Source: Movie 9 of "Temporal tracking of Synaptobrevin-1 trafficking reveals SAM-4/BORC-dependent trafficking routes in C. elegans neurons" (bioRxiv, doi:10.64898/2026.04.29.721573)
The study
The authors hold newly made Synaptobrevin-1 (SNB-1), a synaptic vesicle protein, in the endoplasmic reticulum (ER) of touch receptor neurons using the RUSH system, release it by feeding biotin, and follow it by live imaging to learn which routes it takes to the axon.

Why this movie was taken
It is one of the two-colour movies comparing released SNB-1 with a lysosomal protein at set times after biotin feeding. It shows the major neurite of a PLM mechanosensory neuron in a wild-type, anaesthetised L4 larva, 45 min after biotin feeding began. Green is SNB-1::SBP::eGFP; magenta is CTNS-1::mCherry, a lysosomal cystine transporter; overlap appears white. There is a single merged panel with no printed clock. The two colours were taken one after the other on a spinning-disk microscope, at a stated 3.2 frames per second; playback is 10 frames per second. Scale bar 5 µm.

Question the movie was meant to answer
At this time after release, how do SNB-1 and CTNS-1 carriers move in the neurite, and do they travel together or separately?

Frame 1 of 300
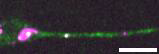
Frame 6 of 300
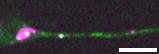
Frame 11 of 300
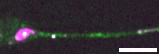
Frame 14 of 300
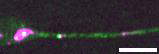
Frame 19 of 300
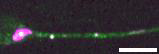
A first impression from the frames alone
A parked SNB-1-only spot becomes a brighter, compact structure and then leaves for the neurite. Seen: SNB-1 beside the cluster is diffuse or faint in the early frames. It becomes one compact bright spot without clear CTNS-1 by about frames 94-214, then around 214-231 it travels along the cluster to the neurite base. It sits there until about 261 and is not distinct at 265. The notes describe the departure but not the preceding compaction. Inference: this may be an SNB-1 carrier forming or loading at a Golgi or post-Golgi site, then leaving with little lysosomal protein, so a lysosome-independent exit route would be visible directly. Focus change, or an already formed vesicle drifting into the plane, could also explain the brightening.

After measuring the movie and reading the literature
Bright vesicle spot reaches neurite base, then retreats
In one neuron, one green spot of a newly released synaptic vesicle protein slowly brightens beside a lysosome cluster and moves about 2 micrometres to the base of the neurite, but after about ten seconds it runs back along the same path and fades from view instead of entering the neurite.

The tests that would settle this cannot be run here: there is no z-stack, Golgi marker or raw separate channel, and only one spot in one cell. What follows describes that single case.

Forty-five minutes after release from the ER, the first reader saw an SNB-1-only spot form beside the lysosomal cluster and leave for the neurite, and suggested a lysosome-independent exit made directly visible.

The brightening is real. Between frames 1 and 220 the spot's green level rises from about 101 to 175 and its peak above local background about threefold, unsaturated. It becomes more compact: the core's share of flank signal rises from 0.40 to 0.55. Total flank signal rises by 37%, nearly all by frame 110, then stays level while the core climbs. This suits gathering of cargo or gradual focusing. The references do not decide. Soma haze and neurite width show no trend, which speaks against focus alone. But the cluster slides and sharpens in frames 1-50, and the neighbouring punctum rises about 18% before falling.

The spot then runs about 1.8 µm along the cluster in frames 220-229, about 0.65 µm/s at the stated frame rate; Methods give about three minutes per movie, so it could be half that. It parks at the neurite base until frame 261.

Its ending differs from the first account. Between 261 and 265 it turns round, retraces its path and fades over the cluster shoulder. In the one run seen it did not enter the neurite, so no exit route can be inferred from it.

The signal dips at nearly the same place on the way out and recovers beyond it, even at the fastest step. I infer that its path leaves and re-enters the focal plane, which makes height a serious explanation for the brightening too. Green in the soma box falls after it fades, as expected if it left the plane or was quenched; fusion is not shown or excluded.

CTNS-1 is low but not shown to be absent: red exceeds its surroundings and rises with green. No marker identifies the compartment.

No repeat was found: 0 of 9 puncta in Movie 3 and 0 of 6 in Movie 2 brightened by more than about 8%, but those movies are shorter and at other times. The paper already reports moving SNB-1 compartments without CTNS-1, most of them at 45 min (Fig 1C), and PMC11081264 shows CTNS-1-free carriers in this neuron. What remains new is one brightening and one return run of unknown cause. I judge it an ordinary excursion of a known kind of compartment.

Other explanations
1. Real loading or compaction of a carrier at a Golgi/post-Golgi site (25%). For: 37% net gain to frame 110, rising core share, most references without trend. Against: total plateaus while core rises; single plane; no marker; in Movie 1 and Fig S2B MAN-II marks mainly two large bodies at the nuclear poles.
2. Coalescence of nearby puncta (10-15%). For: two puncta at frames 28-32 and 73-76; the left one falls 106 to 87 after frame 120 while the spot rises. Against: no merger seen, and it rises during the main brightening.
3. Fusion or acid quenching at the cluster (10-15%, ending only). For: lost at the cluster edge; box green falls. Against: white cluster spot gains no green (7441 to 7139), but saturation and quenching make this test weak.
4. Exit into the neurite (under 5%). Against: 1 of 1 run ends in return.
5. Display artefact, drift or saturation explains everything (under 5%). Against: no duplicate frames, spot unsaturated, cluster nearly still during the run.
6. Spot outside PLM (under 5%). Against: it follows the cluster contour to the neurite base and back.

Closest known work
Nearest opened: PMC11081264 (opened, passages). Same: PLM neuron, CTNS-1 marker, synaptic vesicle protein carriers mostly lacking CTNS-1; SV-lysosomes move mainly retrogradely and stay near the soma. Differs: steady state, neurite kymographs, no history of a single spot in the soma. Left as new: one anecdotal brightening and one return run, cause unknown.
Not opened, seen only as search openings: PMC9894587 (RUSH of synaptotagmin 1 and synaptobrevin 2 in cultured neurons, axonal delivery); PMC8025234 (Rab2 and precursor biogenesis at the trans-Golgi); PMC5716593 (UNC-16/LRK-1 at the Golgi, AP-1 and carrier size). None of these openings mentions this event. Five searches found no title on return of a newly released carrier from the neurite base; that is a shallow search. Back-and-forth carrier motion is ordinary (established knowledge).

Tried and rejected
First script failed on the scale-bar line, rerun as a check. A check printed the focus table, then failed before the brightness-focus correlation; plots were remade in a check but that correlation was not. Gaussian widths before frame 50 rejected (fit limit); core share used instead. Fusion test by green gain in the cluster inconclusive (saturation). Movie 4 rejected as a 45 min control: small crop, one CTNS-1-positive spot. An earlier statement that the neighbouring punctum is flat was wrong and is corrected: it rises about 18%, then falls. An earlier statement that speed is similar along the outward run was also corrected: the step to x25 is fastest and later steps are slower.

